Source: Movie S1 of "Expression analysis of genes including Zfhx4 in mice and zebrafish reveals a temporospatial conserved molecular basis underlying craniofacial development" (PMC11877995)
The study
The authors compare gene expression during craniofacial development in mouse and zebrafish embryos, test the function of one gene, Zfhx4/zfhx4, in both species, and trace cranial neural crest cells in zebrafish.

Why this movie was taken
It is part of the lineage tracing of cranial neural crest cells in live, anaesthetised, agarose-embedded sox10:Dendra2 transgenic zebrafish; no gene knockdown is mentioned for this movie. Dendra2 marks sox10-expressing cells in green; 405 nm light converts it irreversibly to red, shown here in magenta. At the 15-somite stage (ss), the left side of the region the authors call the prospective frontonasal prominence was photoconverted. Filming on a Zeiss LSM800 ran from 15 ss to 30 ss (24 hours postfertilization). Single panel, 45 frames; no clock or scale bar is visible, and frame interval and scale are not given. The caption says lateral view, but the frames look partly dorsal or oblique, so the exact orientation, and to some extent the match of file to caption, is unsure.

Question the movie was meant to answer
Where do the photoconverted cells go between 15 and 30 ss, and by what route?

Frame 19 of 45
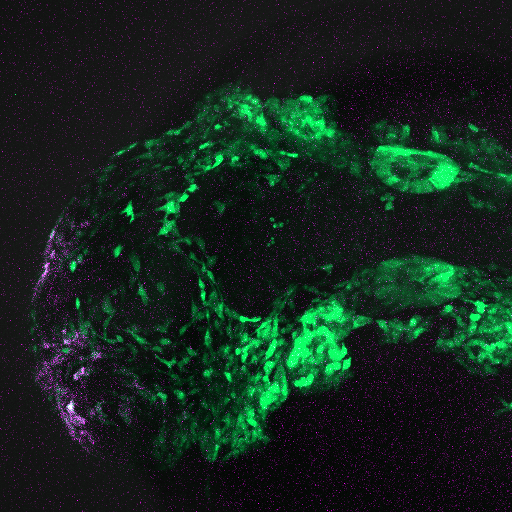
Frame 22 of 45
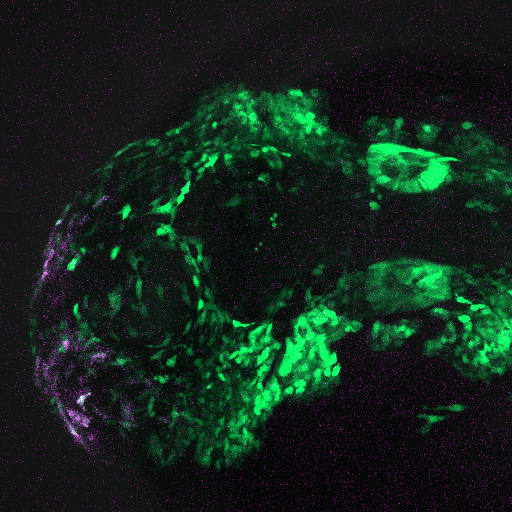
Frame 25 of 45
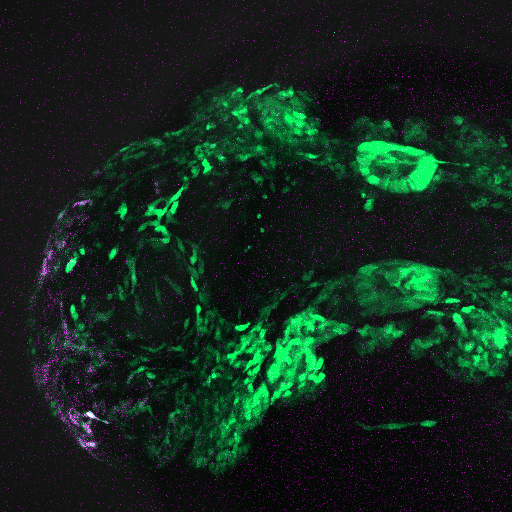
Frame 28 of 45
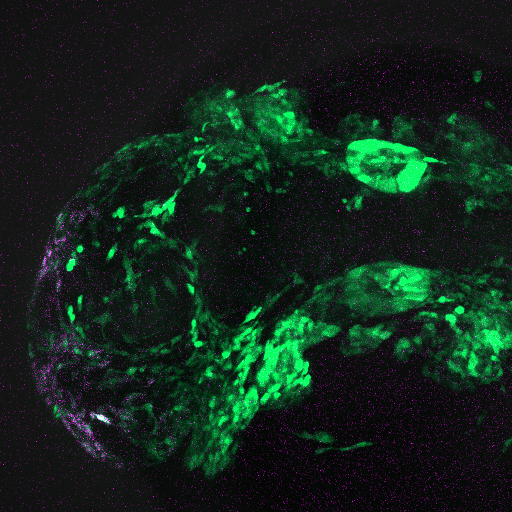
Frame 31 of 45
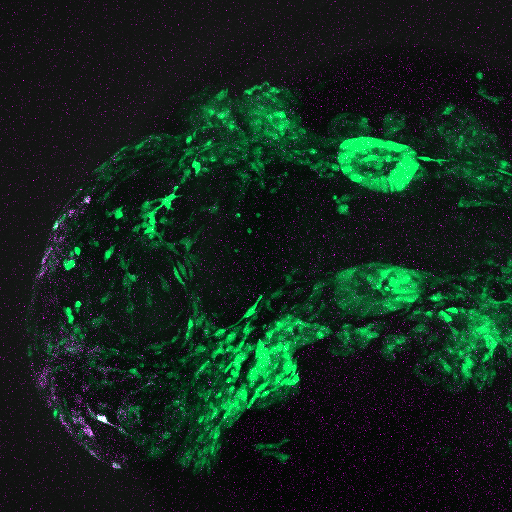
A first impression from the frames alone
Converted crest contains two kinds of cell: a few rich in both Dendra2 forms and many with little unconverted Dendra2. Seen: a few compact cells in the lower converted group, including the one that steps back and probably divides, are bright in both channels, while a diffuse converted rim shows little unconverted signal. Known: new Dendra2 is made unconverted, so double-bright cells may still be expressing sox10. Inference: active expressers may be a distinct lineage, such as pigment or glial precursors, whereas the rim may have switched sox10 off as skeletal mesenchyme does. Incomplete conversion and overlap in depth are alternatives. This matters because the visible route rests largely on the double-bright cells, which may not represent the skeletal population.

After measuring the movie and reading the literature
One traced crest cell becomes relatively greener
In the photoconverted crest at the front of one embryo's head, one bright cell followed for about half the movie gains unconverted (green) Dendra2 relative to red faster than its neighbours' median, but the other converted cells are a continuous mixture and not a second class without green.

Two tests that this claim needs could not be made: the ratio per cell in raw, unclipped z-stacks, and markers for sox10 activity or lineage. A third, secure tracing from frame 1, was tried and came out against it: a double-bright and a red-rich cell trace automatically to the same early cell, through a crowded cluster in frames 9-13.

What remains is modest but visible. The movie converts sox10:Dendra2 cells to red, so later green is residue or newly made protein. One compact white cell can be followed from frame 14 to about frame 31. Its local green-on-red slope climbs from 0.74 to about 1.1, while the median of other converted cells moves from 0.49 to 0.55. A compact neighbour of similar brightness stays red-rich, with 138 red and 80 green at frame 31, and the display channels do not leak into each other.

Was the difference present from the start? At face value yes: raw contrast is about twofold at all times. But the red of the likely ancestor is clipped at frame 1. Measures tolerant of clipping put it at 0.3-0.4, near its neighbours, and synthetic cells match it only at about 0.35 or lower. Independently of identity, 0 of 17 bright converted peaks had a high slope at frame 1, against 2 of 16 at frame 24 and 3 of 12 at frame 31. New Dendra2 synthesis is the likeliest cause, but slow maturation, faster red loss and selection of a late-white cell are untested.

The other half of the finding does not hold. Late ratios form one continuous distribution, and the diffuse converted area gains relative green from 0.33 to 1.14, perhaps partly from arriving cells. Nothing shows a rim that switched sox10 off. A stable reporter would not show that cleanly anyway.

Nor does it clearly repeat. The white cell in S2 starts somewhat high and gains about as fast as its neighbours. S3 has a wide spread at its first frame, which fits incomplete conversion.

The source-paper passages read and Figure 5 treat the converted cells as one population. Unequal sox10 activity is known: ectomesenchyme lowers sox10 from about 15.5 hpf, and some reporter-positive cells near the nose brighten from about 24 hpf as they become neurons, though their crest origin is disputed. What is left is one cell in one embryo, and a caution that the most conspicuous track may be a strong expresser.

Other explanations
1) Incomplete conversion only (0.2): constant raw contrast and S3's early spread fit; against, clip-tolerant start values and 0 of 17 at frame 1.
2) Tracking switch or selection (0.2): the early trace passes through a crowded cluster, and a red-rich cell ends at the same origin; does not explain the rise within frames 14-31.
3) Overlap with an unconverted cell in projection (0.1): against, the same shape in both channels for about 17 frames and in both daughter-like cells; z is unavailable.
4) Difference in division, bleaching, depth or slow maturation (0.15): division lowers both forms; none is tested.
5) Distinct lineage keeping sox10 on (0.12): consistent with known biology, no marker.
6) Two classes with a sox10-off rim (0.03): against, rising rim ratio and a continuous late distribution.
Not exclusive.

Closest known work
Nearest: PMC3601810 (passages read): crest photoconverted at 10-14 somites and followed live; a subset of Sox10:eGFP cells near the nose raises eGFP from about 24 hpf and becomes microvillous neurons; notes that sox10 falls in some lineages while stable eGFP persists. Same: unequal reporter gain at the front of the head. Left as new: only a rising green/red ratio in one converted cell before 24 hpf, with no fate shown.
PMC5749950 (passages read): those sox10:eGFP neurons trace to preplacodal ectoderm instead, so a reporter-high cell here need not be crest.
PMC3349740 (passages read): ectomesenchyme begins lowering sox10 from about 15.5 hpf; no ratio.
PMC8741273 (passages read): single-cell RNA of photoconverted sox10:nEOS first-arch crest; lineages separate mid-migration; other stream.
PMC7774891 (passages read): sox10:kaede conversion of the anteriormost crest, median skull fate; no ratio in the passages.
PMC2872819 (passages read): photoconvertible labelling in mouse; method background.

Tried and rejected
(1) Raw peak G/M over time: constant twofold contrast, read at first as a conversion difference; not relied on because red is clipped 64-100% in frames 1-16. (2) Through-origin shoulder slope: clone equals neighbours in frames 1-12, then diverges; contaminated by neighbours, so replaced by half-clip contour and slope with intercept, checked on synthetic cells (a check failed with a coding error). Half-clip reads low when clipping is slight (true 1.0 gives about 0.5). (3) Two-class test: late frames favour one class, earlier frames two, with overlap. (4) Forward-backward tracking of all converted peaks: few closed (main 5 of 24 from frame 24 and 3 of 19 from frame 31), and the frame-1 origin was ambiguous. (5) My earlier claims of a threefold gain from frame 1, and of a repeat in S2, are withdrawn.

